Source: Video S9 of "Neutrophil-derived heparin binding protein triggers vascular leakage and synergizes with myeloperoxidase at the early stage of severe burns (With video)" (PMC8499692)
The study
The authors ask how blood vessels come to leak early after severe burns, and what neutrophil proteins and the glycocalyx (the hyaluronic acid- and glycoprotein-containing layer covering the vessel endothelium) have to do with it. They use patient samples, cultured endothelial cells, and live confocal imaging of vessels in anaesthetised C57BL/6 mice.

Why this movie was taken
It belongs to a set comparing neutrophils in vessels of the abdominal wall skin under different treatments (sham, hypochlorite, hyaluronidase). This mouse received hyaluronidase, an enzyme used to damage the glycocalyx. Neutrophils are labelled with biotin anti-mouse Ly-6G plus iFluor 647-streptavidin, shown here in green. The vessel lumen is also faintly green; the legend does not say why, or whether a separate plasma tracer is shown. Single panel, Zeiss LSM 900 confocal microscope; the shot represents 100 s, with no printed clock. Scale bar 50 µm.

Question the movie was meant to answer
How do neutrophils behave inside the vessel after hyaluronidase treatment?

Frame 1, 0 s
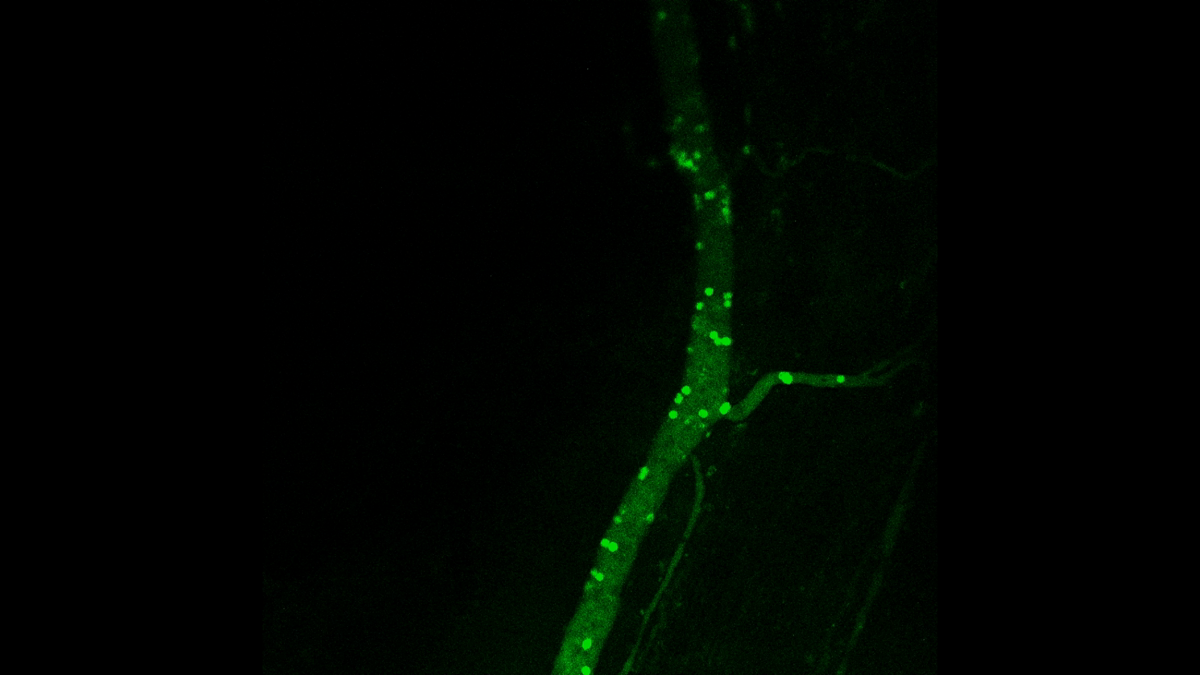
Neutrophils marked by Ly-6G are gathered in a skin vessel of the abdominal wall, many beside the endothelium rather than in midstream. The vessel's width, several neutrophil diameters, and the many wall-associated cells suggest a venule, joined by narrower branches, though flow direction is not yet known. In venules generally, the glycocalyx holds blood cells away from the endothelium and partly buries its adhesion molecules. Neutrophils that get through are captured by selectins, roll, and may then arrest through integrins. Hyaluronidase cuts the layer's hyaluronan, so the experiment asks whether neutrophils then stay at the wall or pass by.

Here, single neutrophils, pairs and a triplet lie along both sides of the vessel, and several sit around the branch mouth, where disturbed flow could favour contact. Others occupy the side branch. Their compact, round outlines suggest slow or stationary cells, since fast-flowing ones would probably smear during scanning, but one frame cannot separate rolling from firm adhesion. Almost all the bright cells are within vessels, giving no clear evidence of emigration. The faint lumen signal, perhaps unbound label in plasma, drops sharply at the wall, so no gross leak is evident. Glycocalyx loss itself is not visualised, and an untreated comparison is needed to attribute this accumulation to the enzyme.

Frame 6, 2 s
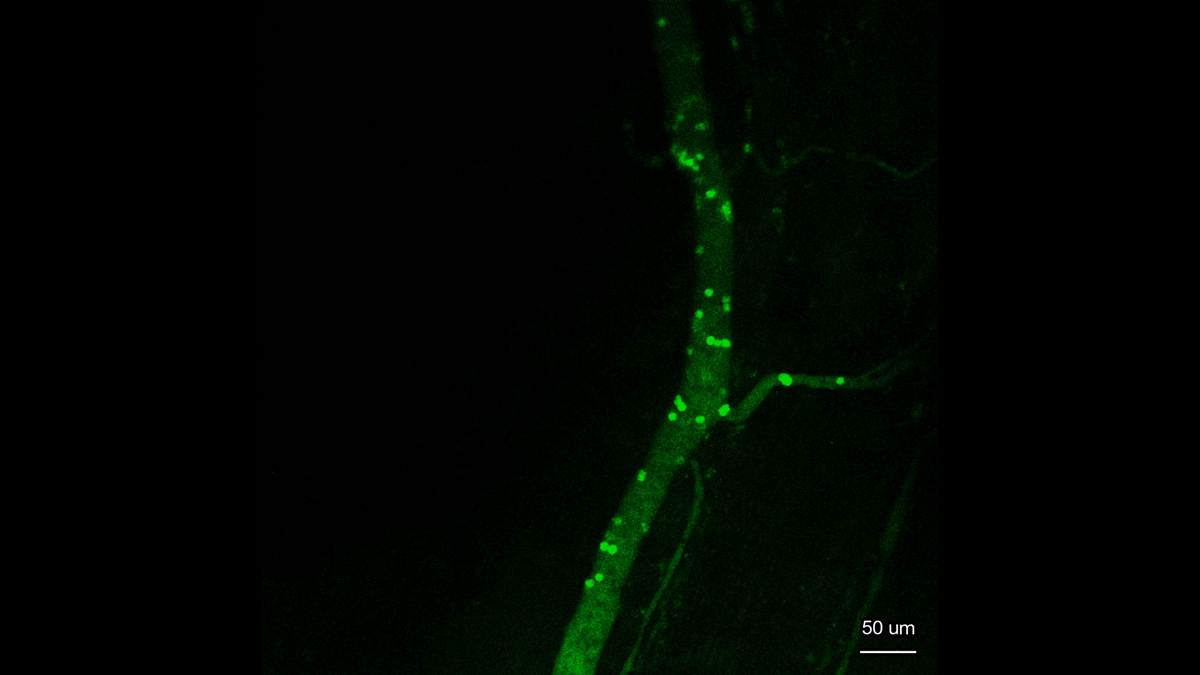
Neutrophils are now seen to roll slowly along the endothelium next to others that hold their place, so this vessel contains both transient and firm contacts. On the wall opposite the branch mouth, one cell travels roughly 16 µm to reach its neighbours, which barely move. Further along, one member of a pair slips about 9 µm away while its partner stays. Speeds of about 4-8 µm/s fit slow rolling with repeated bond formation and release, while the stationary cells are probably integrin-arrested. A new image comes only every 2 s, so cells carried freely in the stream would be missed.

The movers all head from the main vessel above the side branch toward the segment beyond it, which is probably the flow direction; whether the branch feeds or drains this vessel is not shown. Rolling itself favours a venule: in mouse ear skin, leukocytes roll on selectins in venules but not in arterioles or capillaries [PMC5438556]. Two neutrophils in the far segment are gone, having probably rolled out of view or detached. The branch's own neutrophils stay put, as does the tissue. No neutrophil visibly emigrates, and the enzyme's role still needs the sham comparison.

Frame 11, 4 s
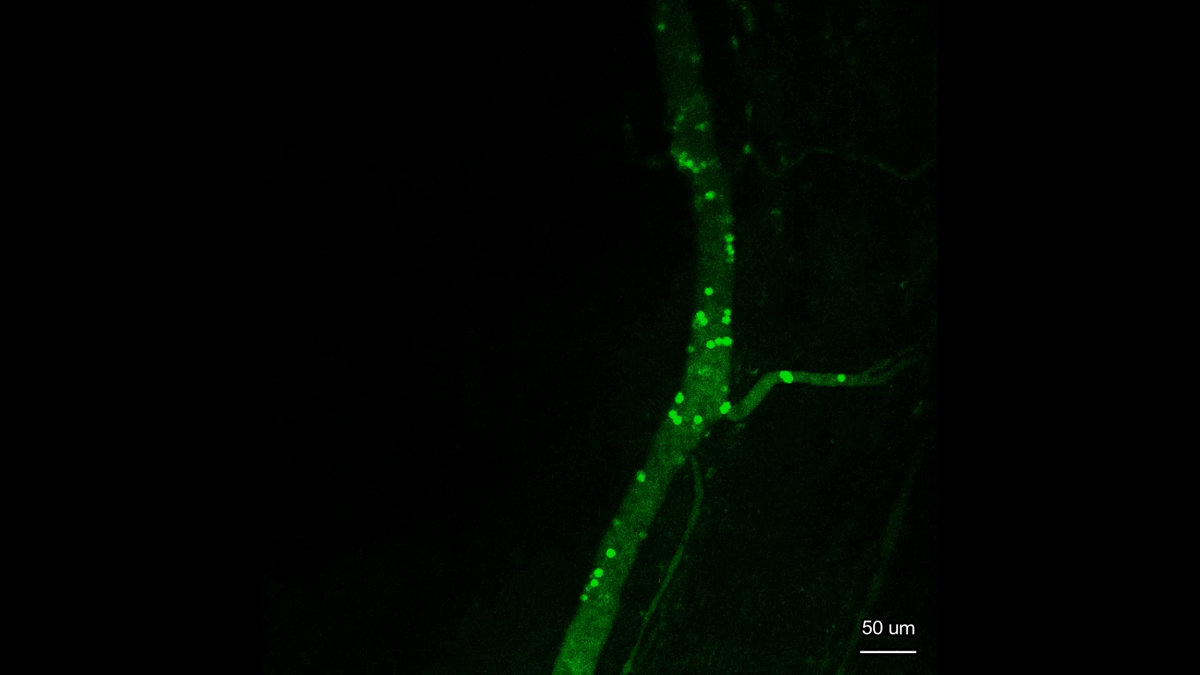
Rolling continues alongside firm arrest, and the rolling neutrophils move at clearly different speeds, all in one direction. A small cluster on the wall upstream of the side branch advances about 30 µm (roughly 15 µm/s), while a pair farther along that wall covers about 11 µm and stops short of the row of three. Two of that row hold their place; its innermost member only creeps a few µm. Opposite the branch mouth, one cell slides about 13 µm past a stationary neighbour to another. In the far segment, one of a pair has probably rolled about 25 µm on while its partner stays, though identities are inferred across a 2 s gap.

The shared direction confirms that flow, rather than random crawling, drives the movement. Neighbours behaving differently in the same stretch suggest that bond number or integrin activation varies from cell to cell, beyond local shear alone. Arrested neutrophils may also act as obstacles or secondary capture sites. The branch's cells remain fixed, so they say nothing about flow there, and none visibly crosses the wall.

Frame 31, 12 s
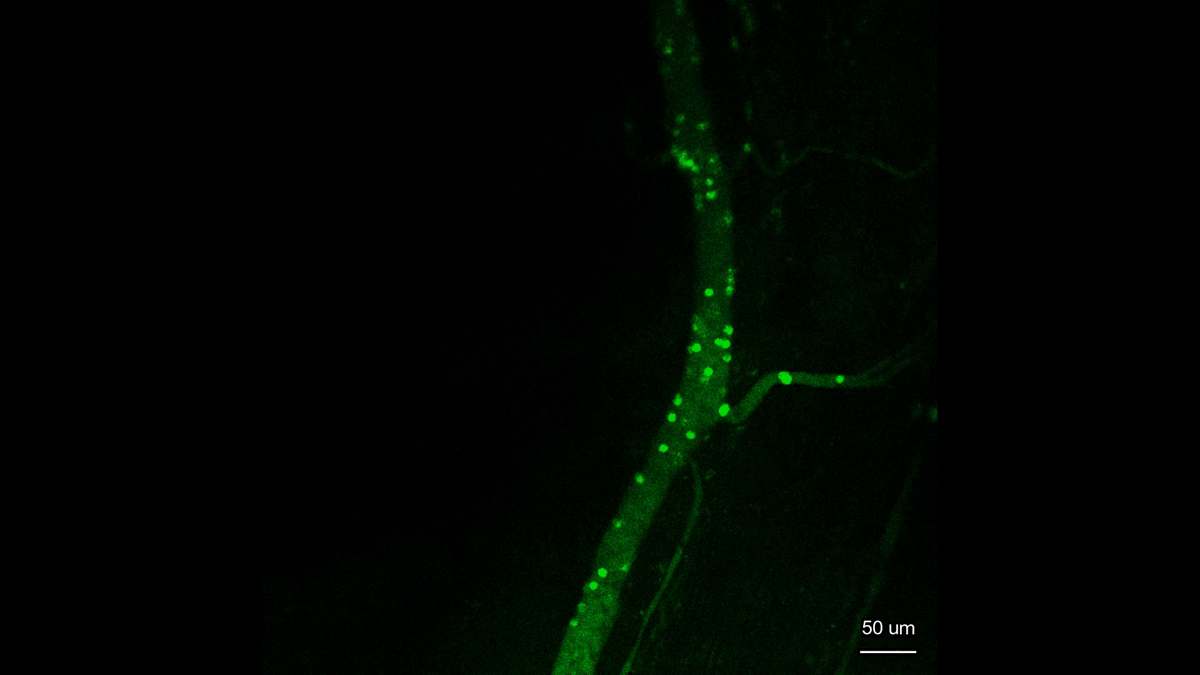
Arrest here proves partly reversible: neutrophils that were held or only creeping now let go and roll downstream, while immediate neighbours stay bound. The innermost cell of the row of three slips about 25 µm away; the other two remain. Opposite the branch mouth, one of two touching cells parts from its partner and travels about 27 µm, fastest at the end.

Rolling is also uneven. The wall cluster upstream advances about 30 µm, nearly all by 8 s, then almost stalls. In the far segment, one cell waits for several seconds and then slips about 18 µm, mostly in the last 2 s, stopping close to a stationary neutrophil. Such pauses and releases fit load-bearing adhesive bonds that break and re-form under flow, probably selectin bonds with incomplete integrin engagement.

A core of neutrophils, including those in the branch and at its mouth, still does not move, suggesting firmer arrest. None visibly emigrates.

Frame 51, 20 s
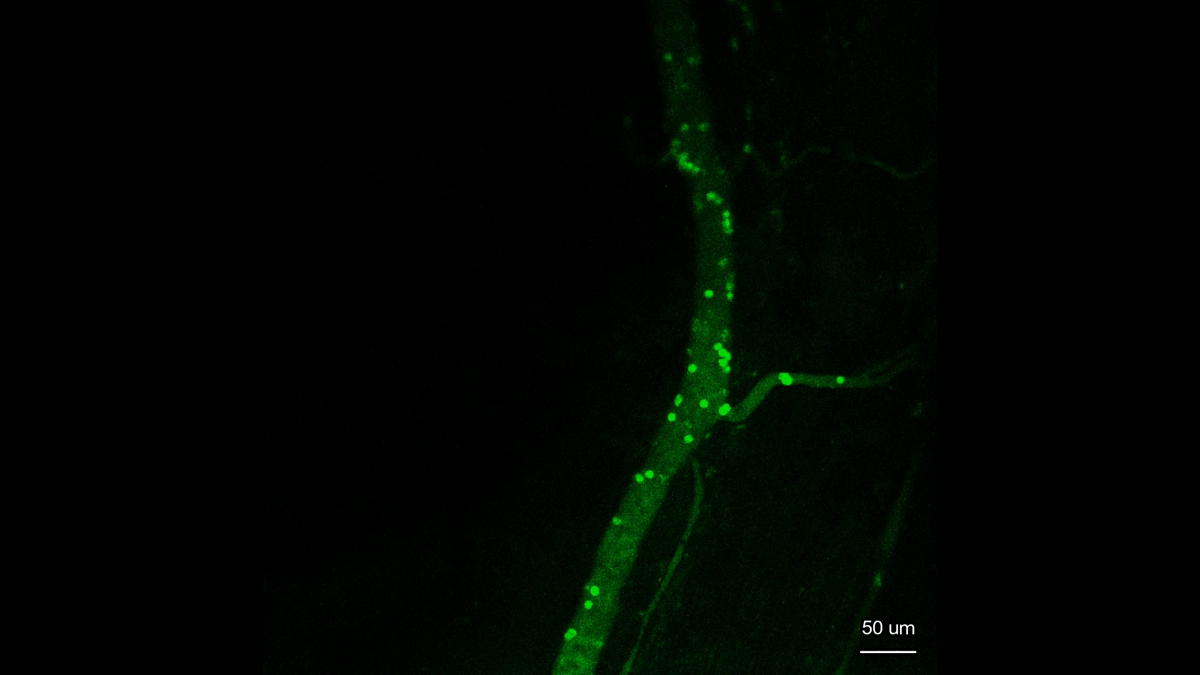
Rolling neutrophils are catching up with slower or arrested ones, so cells now gather temporarily along the wall. Just upstream of the branch mouth, a trailing neutrophil joins the former row, and the group shifts about 10 µm downstream into a tight file. Past the mouth, another rolls about 26 µm, fastest near the end, and stops beside a neutrophil that has not moved.

Contact does not guarantee capture. In the far segment, a trailing cell closes on its partner until they touch, then the leader slips away and both end up about 17 µm downstream. Bonds to the endothelium are probably still breaking and re-forming, with neighbours perhaps adding drag or brief neutrophil-neutrophil tethering. Because a new image comes only every 2 s, holds lasting several images are real pauses, but briefer stops within a rolling cell's path cannot be resolved.

The pair at the mouth and the branch's cells stay arrested through this traffic. None visibly emigrates.

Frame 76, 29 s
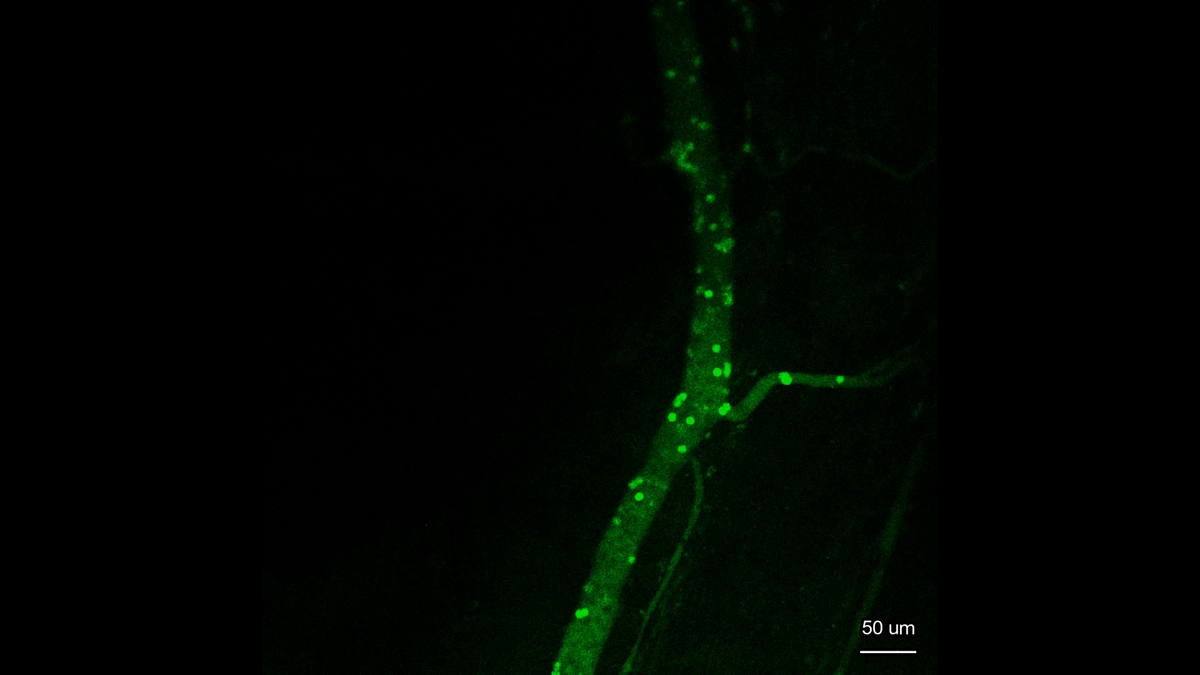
The groups of neutrophils at the wall are turning over cell by cell, which suggests that each cell's own bonds set how long it stays. The tight file upstream of the branch mouth breaks up: one neutrophil holds at its tail, another slips about 16 µm downstream away from the others, and the rest stay against the wall. On the opposite wall, one creeps about 26 µm over the interval and joins a stationary neutrophil, while farther on one of a pair rolls about 20 µm past its partner.

Cells that look midstream near the branch mouth also advance only 10–20 µm in 9 s. Free-flowing cells in venules travel far faster, so these are probably rolling on endothelium above or below the focal plane. In the far segment the two trailing cells close up and move on together, and their leader rolls about 30 µm ahead.

The branch's cells and the pair at its mouth remain arrested, and none visibly emigrates.

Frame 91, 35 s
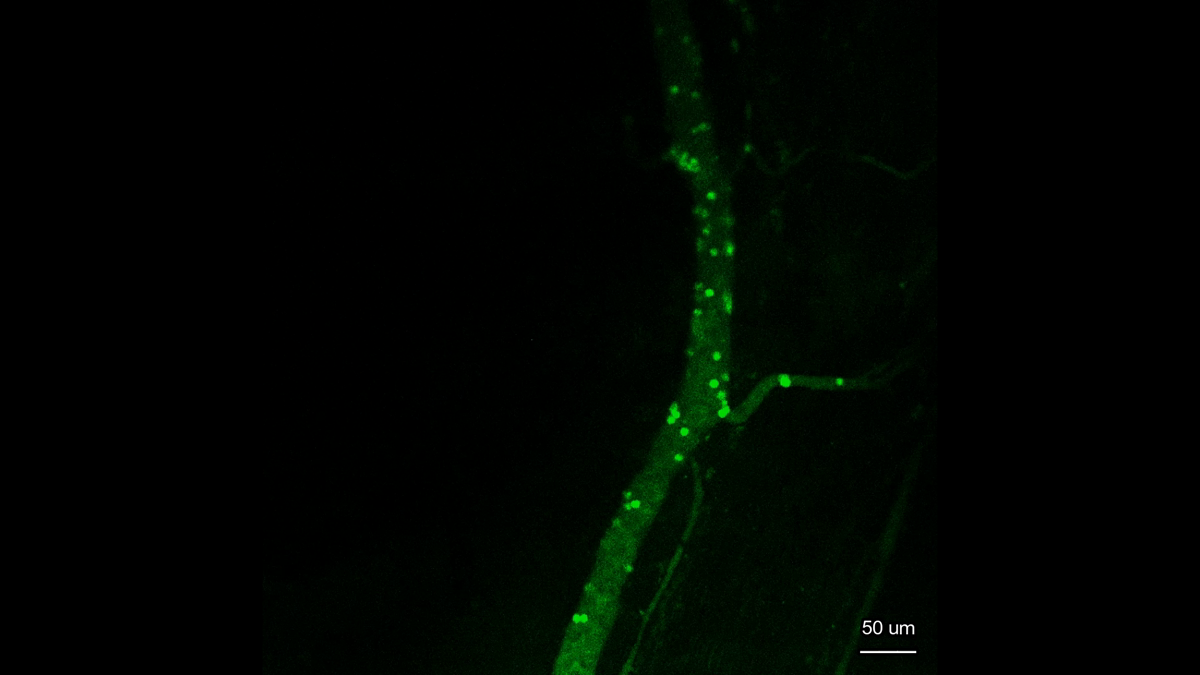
The arrested pair at the branch mouth is now gathering other neutrophils, as cells rolling along the same wall arrive behind it. Two neutrophils leave a small wall group just upstream and travel about 25 µm (roughly 4 µm/s on average), closing into a file against the pair, while a third appears to hold its place. On the opposite wall, a touching pair rolls about 10 µm together and packs against a neutrophil that has barely moved. The arrested cells probably slow the newcomers by obstructing them, by lowering local shear or by brief cell-cell tethering. Whether the newcomers arrest is not yet clear.

Farther upstream, two neutrophils that look midstream stay almost still for 6 s. Free cells could not do so in flow, which strengthens the reading that they are bound to endothelium above or below the focal plane. Others nearby creep 5–10 µm.

The branch's cells move only with the tissue, and none visibly emigrates.

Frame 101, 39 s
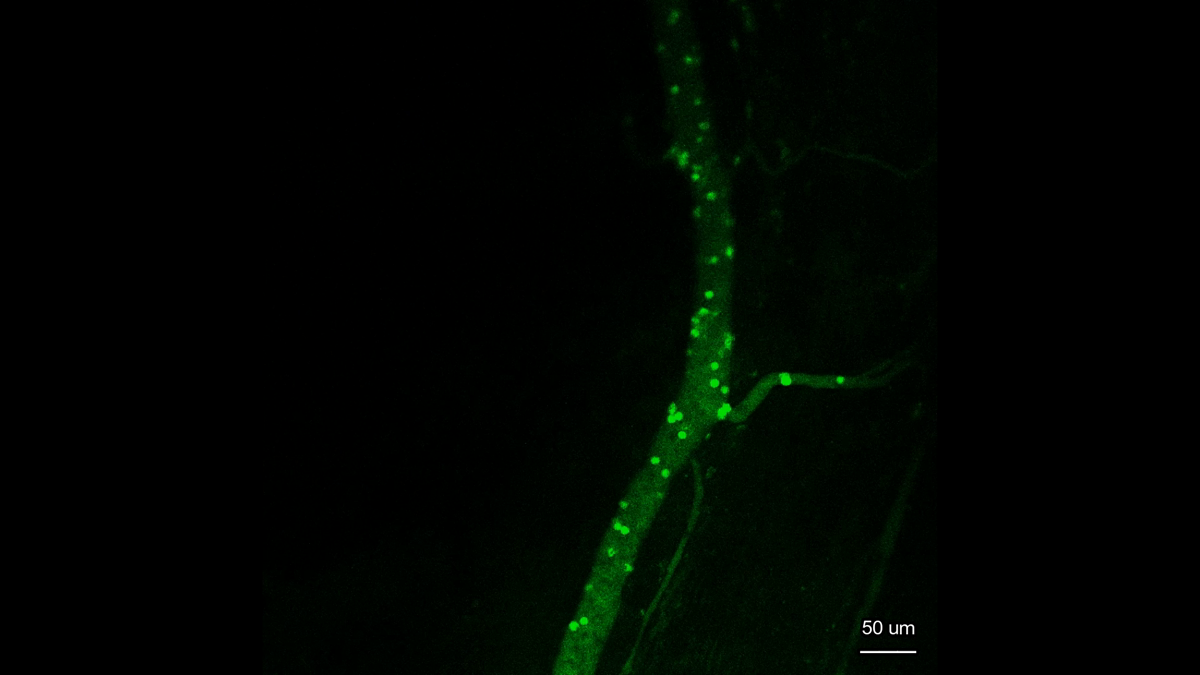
The queue behind the arrested pair at the branch mouth largely breaks up, so packing against arrested cells here is mostly a pause rather than capture. Within about 2 s the two newcomers nearest the pair are no longer distinct. The mass at the mouth stays about a quarter larger than the pair alone, so one has probably packed against it while the other slipped past. Behind it another group rolls about 33 µm along the same wall (roughly 8 µm/s).

Two neutrophils appear near the opposite wall, then leave that site by the end. A new cell past the mouth may be one of them, implying tens of µm/s, probably through weaker or briefly lost bonds. Meanwhile a neutrophil between the walls barely moves, so exposure to the same vessel's flow does not dictate release.

Farther upstream, a neutrophil that had been still at the end of a narrow capillary shifts about 12 µm toward the main vessel and stops again. That is the first sign that this capillary drains into it, which supports a venule. In the far segment, two members of a trio roll 20-25 µm while the third lags. The branch's cells remain fixed, and none visibly emigrates.

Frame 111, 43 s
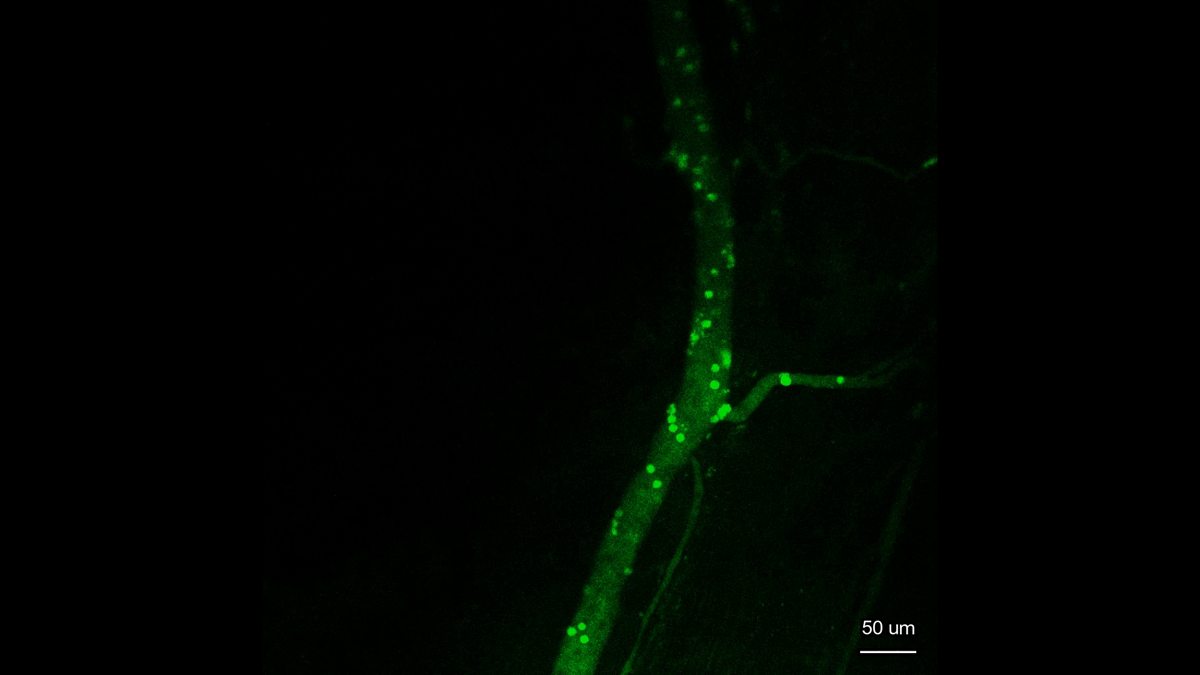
The arrested pair at the branch mouth again delays neutrophils without keeping them. By the end one sits against the pair's downstream side, having appeared there within 2 s. Either the cell creeping just upstream slipped around the pair, about 27 µm in all, or it took the place of a neutrophil already packed there, which was released. Opposite the mouth, one of two touching neutrophils slides about 12 µm past its partner, leaving them in file along the wall. Both shifts suggest that bonds re-form while cells skirt arrested neighbours, with reduced shear perhaps helping the first settle in the pair's lee.

In the far segment a third neutrophil joins a slowly advancing pair. It came from at least 40 µm upstream, so it probably moved at 20 µm/s or more, bound only weakly or briefly.

At the far end of the narrow capillary that meets the main vessel upstream, a neutrophil has appeared that looks stretched along the lumen, probably squeezed by capillary walls, though scan smear is possible. The two midstream cells by the mouth and the branch's cells hold; none visibly emigrates.

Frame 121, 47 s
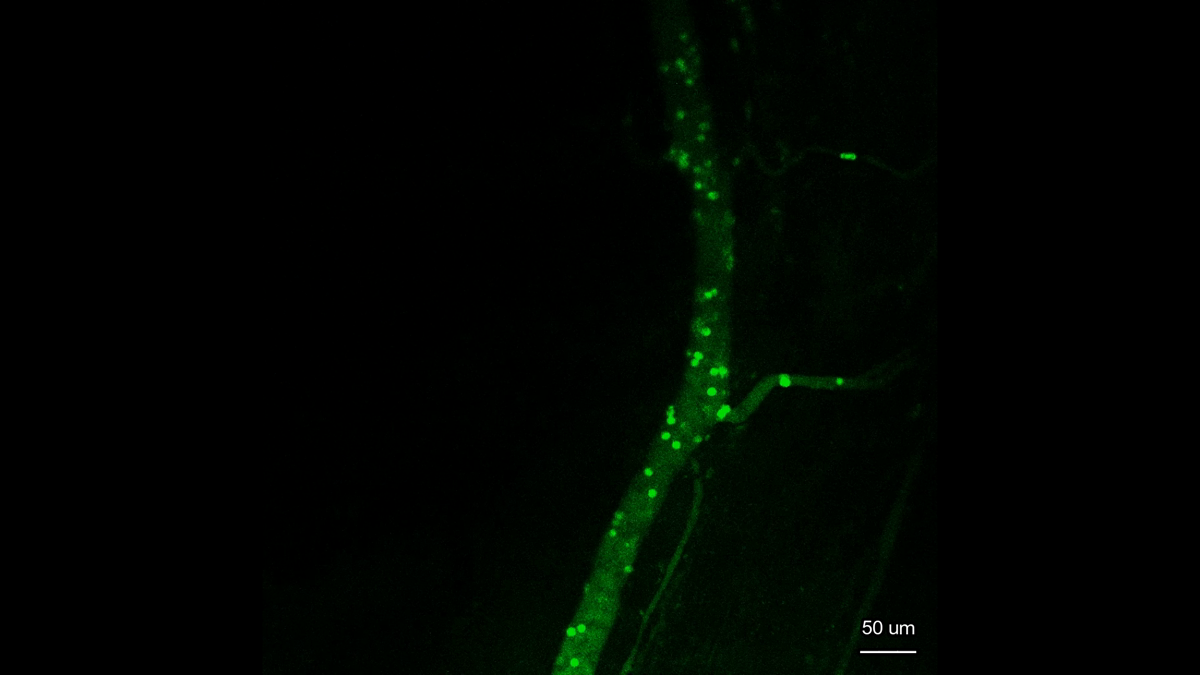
Neutrophils are now travelling by two routes: adhesive rolling in the venule and squeezing through a capillary. The stretched neutrophil in the narrow side vessel advances about 80 µm within roughly 2 s (40 µm/s or more), toward the venule. It then nearly stops but stays elongated along the vessel, making scan smear unlikely and favouring deformation by a tight lumen. Its halt could reflect mechanical resistance, a local flow drop or adhesion.

In the venule, the neutrophil sheltered behind the branch-mouth pair has gone. It probably became the cell about 23 µm downstream, so it had only paused there, not settled. Upstream, a trailing neutrophil rolls about 17 µm, finishing fast, and stops against a stationary neighbour. In the far segment, one of three slips about 22 µm away, mostly early, while the other two hold. Such stop-and-go motion still fits bonds that fail and re-form cell by cell.

The arrested pair and the branch's cells remain, and none visibly emigrates.

